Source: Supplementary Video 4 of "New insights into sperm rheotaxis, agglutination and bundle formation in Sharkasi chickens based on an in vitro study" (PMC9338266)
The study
The authors collect semen from naked-neck Sharkasi roosters, dilute it in Beltsville poultry semen extender, and watch the sperm in a microfluidic channel (200 µm wide, 20 µm high) meant to resemble the hen's sperm storage tubules, which are hidden inside an opaque oviduct. Fluid flow can be driven through the channel by hydrostatic pressure. They look at single ("lonesome") sperm and at thread-like bundles of agglutinated sperm.

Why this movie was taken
It is part of the description of the bundles, and the text links it to a high-speed camera running at 950 frames/s. Unstained, untreated live sperm, seen in greyscale that appears to be phase contrast; there is no fluorescent marker. Single panel, with black bands above and below the picture. The file has 300 frames; whether each is one camera frame is not stated. No clock, scale bar or labels; the objective, the flow speed and the flow direction in this clip are not given.

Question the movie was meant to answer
How do the different parts of a sperm bundle behave over time, and does the bundle as a whole change position or shape?

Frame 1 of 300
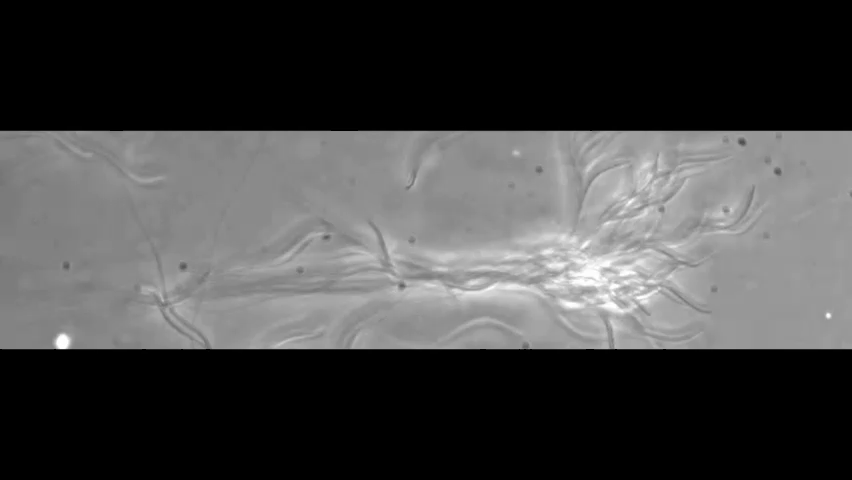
Chicken sperm are filiform cells: a slim, slightly curved head with the acrosome at its tip and the nucleus behind, a short midpiece carrying mitochondria, and a long flagellum whose dynein-driven bending waves push the cell forward. In the hen, sperm are held for days to weeks in narrow storage tubules, where they can lie side by side in clusters; the channel imitates that confinement. This movie asks what happens when many such motors are agglutinated: whether the parts of a bundle beat alike, and whether their combined forces move or reshape the whole.

At the start the bundle is already assembled and polarised. A long trunk of nearly parallel filaments leads into a crowded zone, bright in phase contrast because many cells overlap there, and beyond it the bundle splays into separate tufts. The thick, sickle-shaped rods in these tufts look like heads, so the trunk is probably mostly aligned flagella, though single cells cannot be traced end to end. Free tips would have more room to swing than the packed trunk. Other sperm lie along its flank, across its far end and loose nearby. One frame cannot show beating, adhesion strength or flow, so motility remains to be tested.

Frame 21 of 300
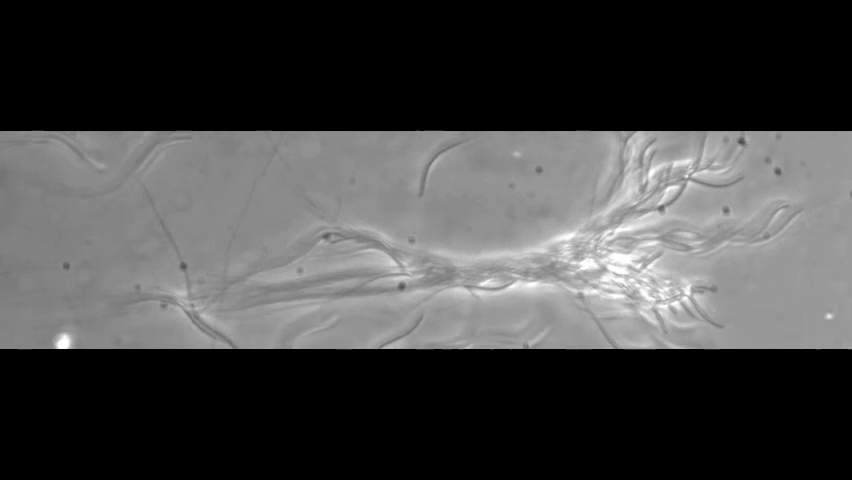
The bundle is alive at its free end: its sperm bend, swing and regroup, while the trunk keeps its form and gives only slightly. The loosely splayed heads sort into three lobes. In the middle one, cells first curve away separately, then swing down and line up in a wavy, braid-like strand; in the lower one, the crowded cells extend outward. Neighbours that touch are probably held by adhesion and by the fluid their beats share, so their bends align locally while the lobes stay out of step.

A lone sperm above the trunk swings its head end back and forth, returning to a similar pose about every ten to twelve frames, so beating continues outside the bundle too. A head projecting from the trunk's flank folds down along it. The trunk, the split zone and the crossed cells at the trailing end all shift slightly headward past fixed specks, and the lone sperm shifts by a similar amount although its head does not point that way. The bundle as a whole may therefore be moving, but so short a stretch cannot tell its own thrust from flow.

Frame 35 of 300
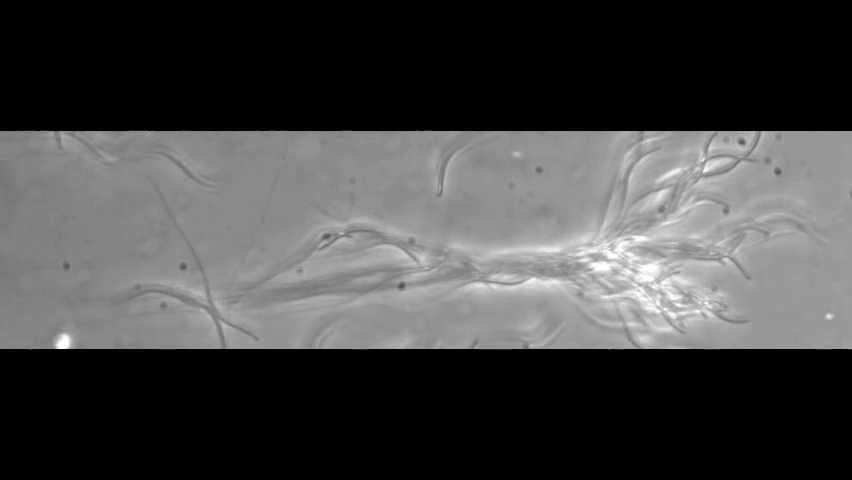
The bundle's front lobes now cycle between gathering and splaying, each on its own schedule. The upper lobe's sperm draw together into a tight cord, then part into an open fan. The middle braid first stays closed and swings as one, then unzips at its tip: one head turns sharply down while its neighbours arch forward. Contact here therefore looks reversible, probably because adhesion holds the cells together until out-of-phase bending pries the heads apart.

The trunk keeps its shape, but the bundle keeps creeping toward its heads: the split point, trunk and crossed cells all shift that way past fixed specks, and the crest of the flank bend edges forward from beneath the speck that overlies it. The lone sperm, back in a similar pose after about 12 frames, has also shifted slightly in that direction, so slow flow could contribute alongside the bundle's own thrust.

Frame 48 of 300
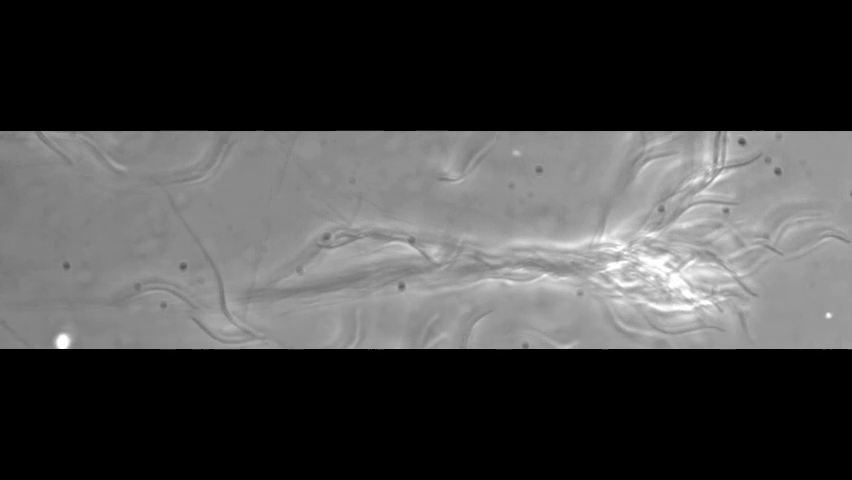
The front lobes swap states: the middle strand loosens while the lower lobe packs together. The tight middle cable opens into several wavy sperm that reach forward in separate arcs, so the unzipping seen earlier at its tip now extends back toward its base. Below it, splayed heads draw into a denser, brighter mass and outer cells sweep forward along its margin. This fits local coordination among touching cells without one beat shared by the whole bundle.

The trunk stays intact, but its flank bend and trailing end keep shifting headward past the fixed specks. Thin filaments outside the trunk, presumably flagella, and the lone sperm, compared in similar poses, also move that way. This shared drift strengthens the case for slow flow; any thrust from the bundle cannot be separated from it. At the rear, one crossed cell's thicker end, probably its head, swings from across the bundle's axis to point headward, so that cell is actively bending too.

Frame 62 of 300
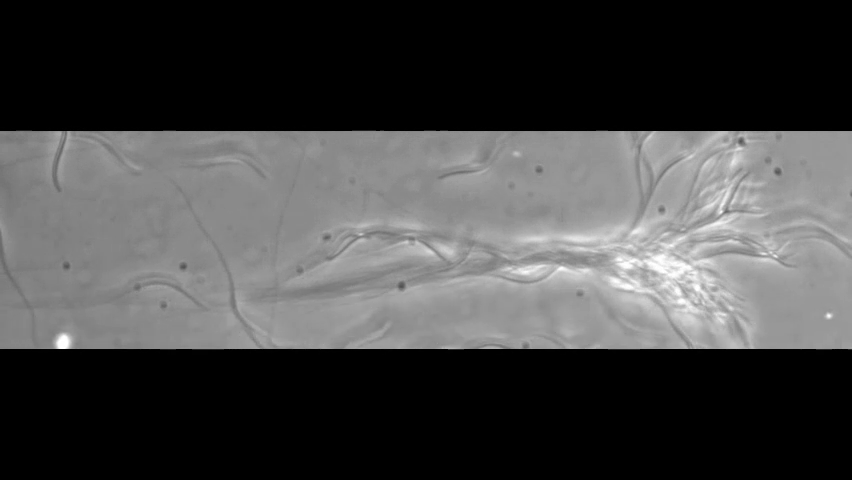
The lobes keep reassembling independently, and this time two of them gather while the third opens. The middle sperm, spread as separate arcs, come back together over about ten frames into a braid-like strand. The lower mass tightens from a ragged brush into a tapering plume angled away from it. The upper lobe does the opposite, its cord opening into a fan of nearly parallel cells. The middle strand's opening was therefore temporary, which supports reversible contact, probably weak adhesion plus bending waves that drift in and out of phase.

The trunk is not wholly rigid: a filament on its lower flank bows outward and leaves a gap, as if compressed or actively bending while still held at both ends. The lone sperm completes another swing in about 12 frames. Headward creep continues in the split point, trunk and crossed cell, and a long sperm enters from behind the bundle, consistent with slow flow, though it could be swimming.

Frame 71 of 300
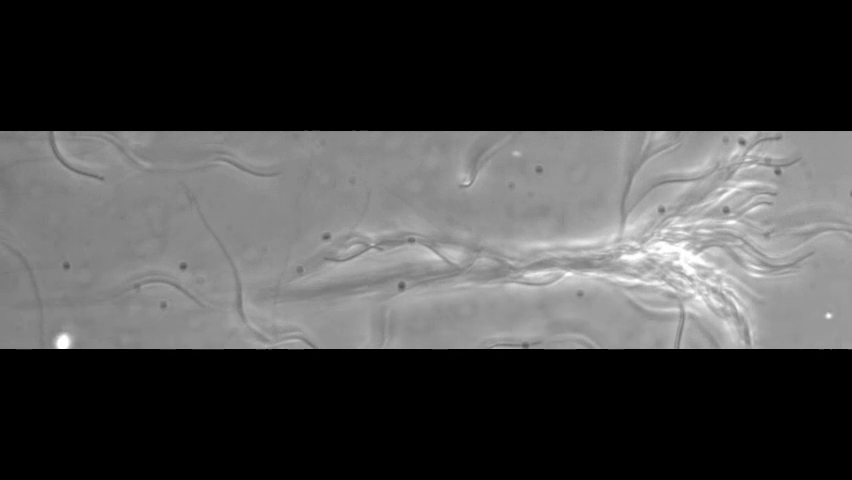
The front lobes have redirected as groups. The upper lobe's sperm swing down from a steep fan toward the trunk axis, and their tips separate into wavy, staggered curves. The lower plume narrows and curls away from the axis into a hooked sheaf. Bending waves in neighbouring cells are probably aligned enough to swing each lobe, yet not locked, since tips within a lobe still differ. The middle strand goes from a downward arch to an S-shape with its tip lifted, as expected if a bend is travelling along it. Between it and the lower plume two sperm ends stand clear: one at the plume's edge blurs back among its neighbours, while a shorter one nearer the split emerges and stays exposed, showing again that single cells can leave the packed edge.

In the trunk, the bowed filament shallows only slightly and then bows again, so the gap beneath it stays open: this length of filament remains slack between its two points of attachment. The crossed cell turns its thick end headward again, and a loose sperm behind the bundle makes a similar swing. Small headward creep continues in that crossed cell and the long sperm behind it, so flow remains a plausible contributor.

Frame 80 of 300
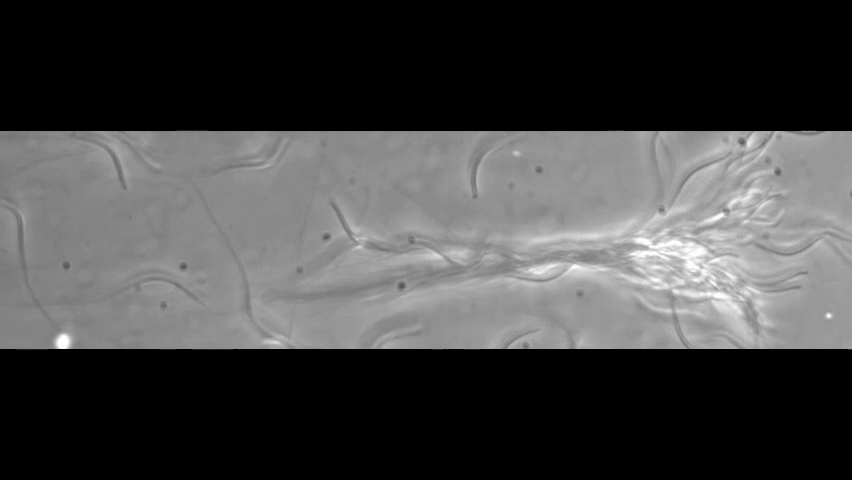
The tufts reshuffle again: the middle strand opens while its neighbours change shape on either side. Some middle sperm arch down beside the lower lobe before lifting forward, leaving a few wavy cells reaching out separately. The upper lobe draws into narrower bands. The lower lobe keeps its hooked outer edge, but near the end the cells above that edge spread into a crowded brush, filling in toward the trunk axis. Neighbours are probably being traded between lobes, although individual cells cannot be followed through the crowd. The short head exposed beside the middle strand stays clear throughout, advancing slightly while its base remains in the crowd, so separation can last.

At the rear, one crossed sperm lifts its thick end from beside the trunk and swings it outward, with its thinner part still among the others. Cells there are bending but apparently tethered. The lone sperm swings again. The split point and the long sperm behind the bundle both creep headward, leaving slow flow and thrust unresolved.

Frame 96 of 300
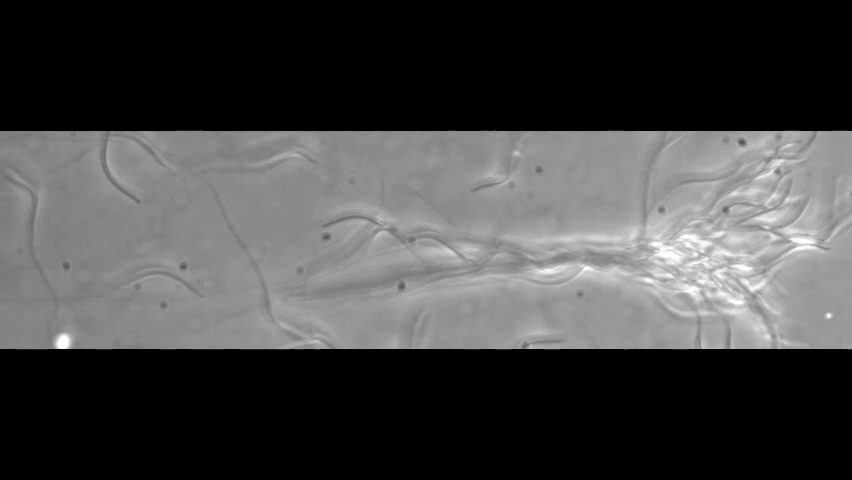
The middle sperm join tip-first into a new strand. At the start they reach out as separate wavy arcs; two lower cells close side by side within a few frames, then lift until their tips meet an arc from above. Another cell, apparently from the upper lobe's side, leans into the same point. The shared tip becomes a bright cable while open loops remain behind it, so contact can begin at the free ends as well as come apart there. Crossing bends probably bring the tips together, and weak adhesion may keep them there for a time, unless some merely overlap in projection.

Meanwhile the upper lobe opens into separate curved heads, and the lower sheaf frays into a looser brush with a few projecting cells. At the rear, the crossed sperm curls its raised thick end back into an arch while its attached part moves headward. The trunk, the long sperm behind and the lone sperm (after another 11-frame swing) also creep headward, yet an arched sperm behind the bundle barely moves. It is probably stuck to the surface, so its stillness does not exclude flow.

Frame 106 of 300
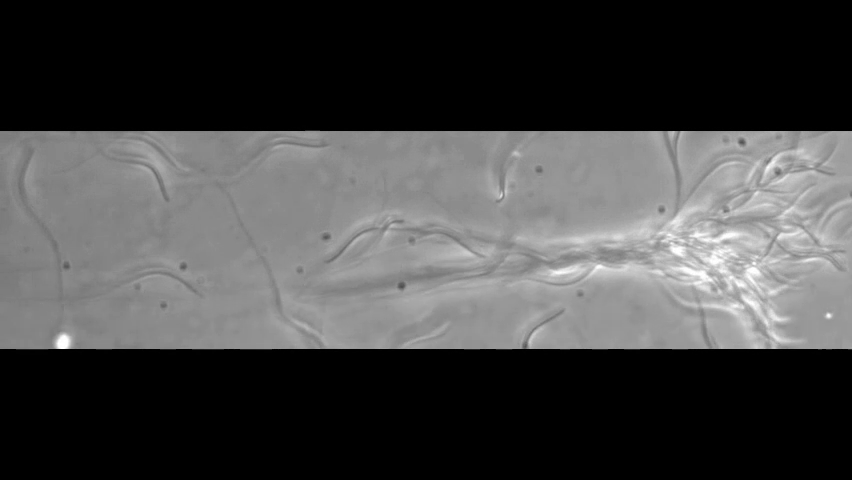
The middle strand's tip-first join is short-lived: its bright shared cable slides forward, dims and loosens within about seven frames, leaving at least two wavy tips a small gap apart. From first touch to loosening the contact lasted roughly 15 frames, little more than one beat of the lone sperm, so adhesion at the free ends is probably weak. The neighbouring lobes change differently. Upper-lobe sperm swing from steep curves into longer arcs leaning forward, while the lower lobe broadens from a steep taper as its outermost tips curl forward.

At the rear, the crossed sperm swings its raised thick end back down toward the trunk while its crossing point edges headward, so it still bends against a tether. The split point and several loose sperm also creep that way, but the arched sperm behind stays put, as expected if it is stuck. The lone sperm again swings its free end toward the trunk. Slow flow and thrust remain inseparable.

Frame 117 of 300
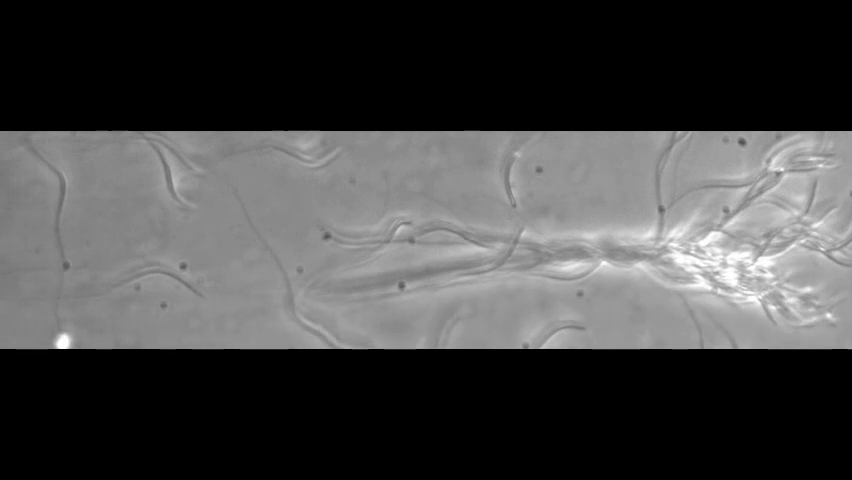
The front of the bundle tightens again, as each lobe swings in its own direction. The lower lobe changes most: its sperm lift continuously from a steep taper toward the trunk axis, while the ragged brush packs into a dense, bright mass with a few heads projecting from its edge. The middle sperm, loosened after their brief tip contact, gather further back into a raised, wavy braid, with one head standing out from it, so a clear gap opens below. The upper sperm draw from long arcs into a narrow cord. Local bending probably brings neighbours together repeatedly, with weak adhesion favouring regrouping.

At the rear, the crossed sperm swings its thick end outward again while its other part stays among the trunk cells, so the tethered bending repeats. The lone sperm completes another 11-frame swing. It and the long sperm behind the bundle again shift headward while the arched sperm stays put, which leaves flow a plausible contributor.

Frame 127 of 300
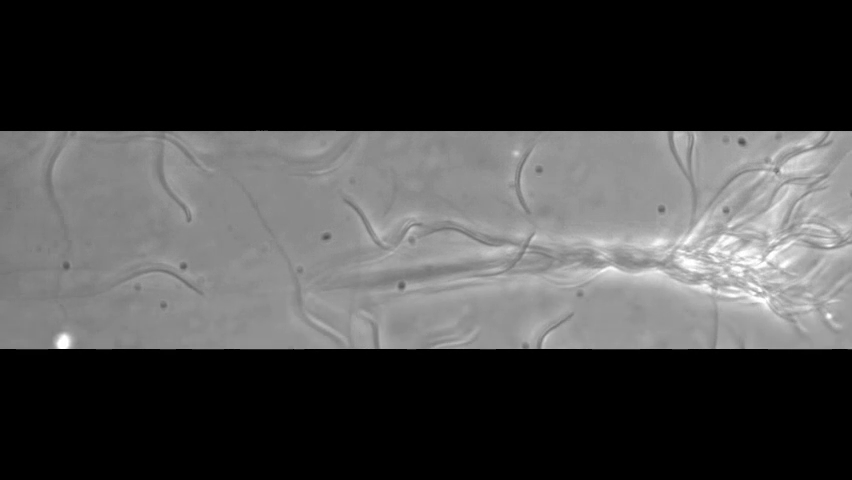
The bundle's front shifts from gathered back to splayed, so the tightening I just described was another temporary phase. The upper lobe's narrow cord opens first at its tip into loops, then along its length into a fan of separate curved sperm that fills much of the gap above the middle strand. The middle strand keeps its wavy loop while the head standing out from it swings forward. The lower lobe's bright mass loosens into overlapping wavy cells, with heads projecting at its far edge. Packing probably lasts only while neighbouring bends match, with adhesion too weak to hold heads together once they diverge.

At the rear, the crossed sperm lifts its free thick end from alongside the trunk into a steep, kinked pose, pivoting where it meets the trunk filaments. The lone sperm hooks its free end backward, then recovers within about ten frames. The trunk, crossed cells and lone sperm again edge headward past the stationary arched sperm; flow and thrust remain inseparable.

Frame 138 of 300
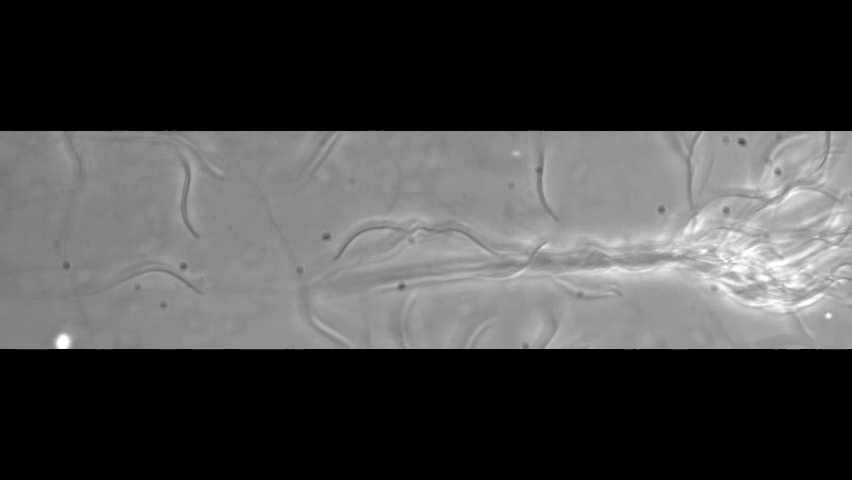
The bundle's front lobes now bend toward the bundle axis while staying loosely packed. The lower lobe, a downward taper, swells into a rounded basket as its outer sperm curve forward and up. The upper sperm swing from a steep fan into long forward arcs with open loops between them, and the middle strand's closed loop gives way to cells that cross near their tips. Sperm can therefore redirect together without zipping into a cord, probably steered by crowding and shared fluid as much as by adhesion.

The trunk responds too: its wavy outline straightens, and the sperm that had bowed from its lower flank peels off progressively, leaving its free end hooked outward. Adhesion there is probably reversible as well, not just at the tips. At the rear, the crossed sperm's steep kink relaxes as its thick end sweeps back and down into a smooth arch, still joined to the trunk. The lone sperm hooks backward and recovers in about 11 frames, but this time its head swings past its usual limit, across the axis toward the headward side, so the cell is starting to turn around. Slight headward creep continues past the stationary arched sperm, still without separating flow from thrust.

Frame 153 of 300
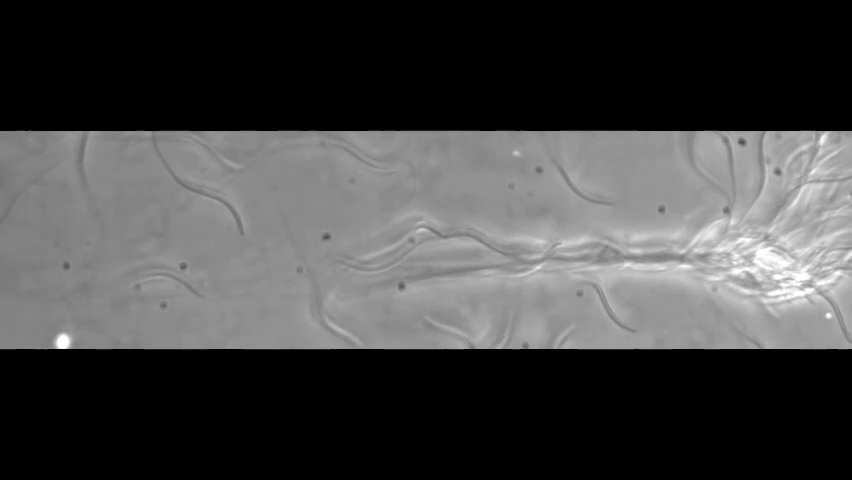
The upper lobe's sperm swing together from long forward arcs into a steep fan, while the lower mass packs back into a dense, bright knot. Large loops between the upper cells collapse first, then their curves straighten into nearly parallel lines. Crowding and shared fluid probably align them without drawing them into a cord. In the lower lobe, the rounded basket contracts toward the split point, but one thick, head-like end pulls clear of its edge and stays out for about ten frames, so packing and separation happen side by side.

The sperm that peeled from the trunk's flank turns its hooked end outward until it points steeply away, so that contact does not quickly re-form. The lone sperm completes its turn: its head, which had pointed across or back along the bundle, now leads headward with the flagellum trailing, and it keeps its 12-frame beat. What turned it is not visible; its own beat, a nearby surface or flow could all do so. At the rear, the crossed sperm's arch sharpens and its thick end swings back and flattens. The trunk, split point and crossed cells again creep headward. The arched sperm's thick end stays fixed while its rear part fades from view, probably leaving the focal plane, as expected if it is stuck by its front.

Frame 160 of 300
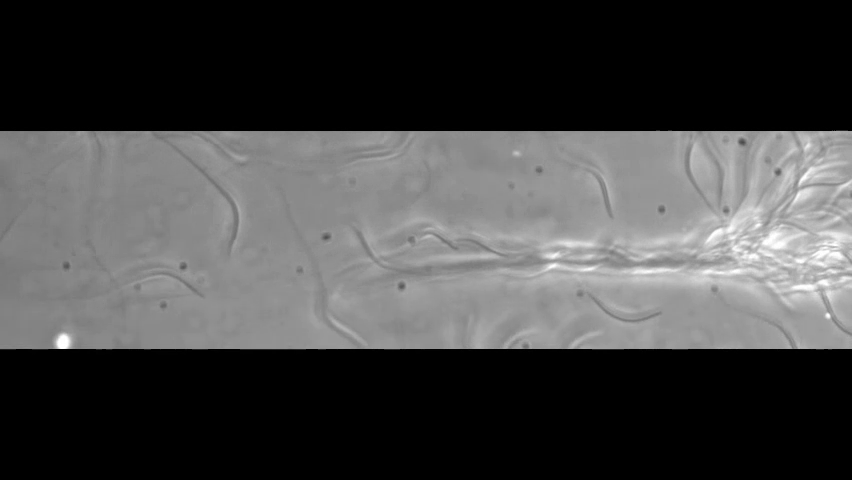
The lower lobe's dense knot unpacks: its compact overlap stretches headward into a looser brush of wavy filaments, while one thick, head-like end below it stays clear of the edge. The upper lobe keeps its steep fan, but its rearmost sperm bow apart into an open loop. Tight packing again lasts only a few frames, as expected if out-of-phase bending overcomes weak adhesion.

The sperm that peeled from the trunk's flank swings its free end from steeply outward to a forward hook, so it beats without rejoining. It may now be fully detached, since its visible base lies off the trunk.

At the rear, the crossed sperm lifts its free thick end outward from its flattened pose, repeating the tethered swing. The flank filament's tall arch flattens as the trunk ahead becomes wavier, probably through bending or sliding of its filaments. The lone sperm completes about half a swing. The trunk and split point edge headward past the fixed arched sperm, with flow and thrust still unresolved.

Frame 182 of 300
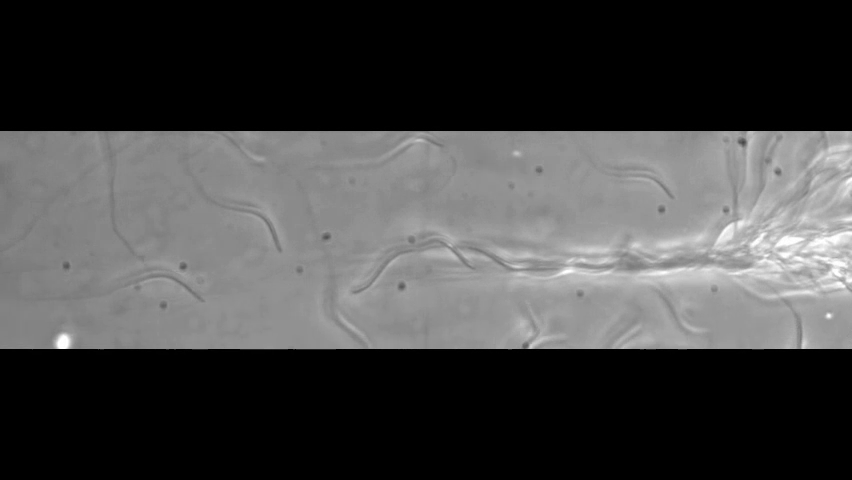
The sperm that peeled off the trunk is now free: it travels headward along the trunk's flank, its visible base leaving the fixed speck it lay beside, and flexes without rejoining. The lone sperm, now swimming head-first in the bundle's direction, completes two swings of 11-12 frames and advances with each. Both outpace the trunk's flank filament severalfold, while the long sperm behind barely creeps. Before it turned around, the lone sperm only kept pace with the trunk; its speed has since risen between two and three times. One uniform drift cannot explain that change in a single cell. Swimming probably adds to the free cells' progress, though flow varying with height, or drag on attached cells, remains possible.

At the rear, the crossed sperm sweeps its thick end backward and then across the trunk axis to the opposite side. Its bend shifts from that end toward the trunk, as expected for a flagellar wave if the thick end is the head, leaving it in one long arch with the flank filament.

In the upper lobe, the open loop closes and re-forms as its sperm bend, yet two filaments keep meeting at one point for about 18 frames. Some contacts may therefore outlast a beat, unless these cells merely cross in projection.

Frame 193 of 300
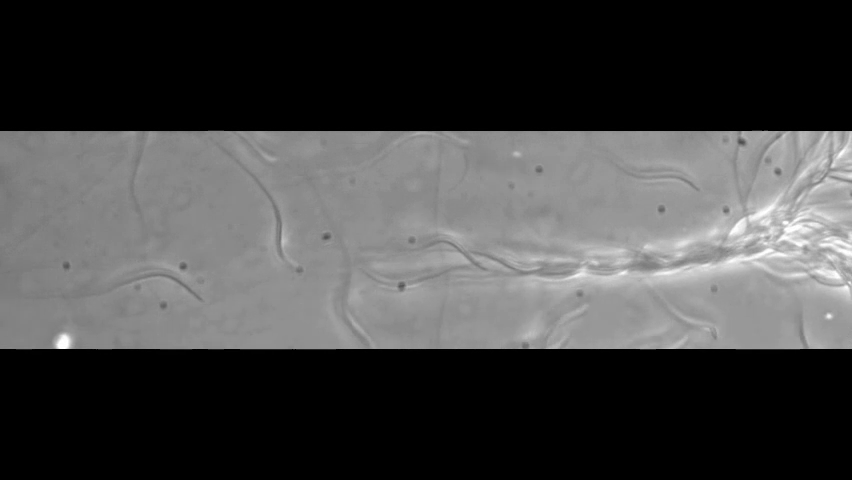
The bundle's shape now changes as a whole: the front part of the trunk, nearly straight until now, curves toward the upper lobe, mostly in the last five frames or so, carrying the crowded split zone with it. The trunk also looks more braided. Lateral forces from the beating tufts probably bend it, perhaps helped by its own flagella bending or sliding together, so my earlier picture of a trunk that holds its course needs qualifying. Meanwhile the upper-lobe sperm gather into a steep cord, and the cells below arch away from it, so the crowd divides into diverging branches.

At the rear, the crossed sperm's thick end sinks and blurs, and its long arch reverses into a shallow bend beneath the trunk. It is probably starting the opposite bend while tilting out of focus. The lone sperm completes another 11-frame swing and advances, and the peeled sperm also moves headward; both outpace the trunk's rear filament, while the arched sperm stays fixed. Swimming by free cells still fits better than uniform drift.

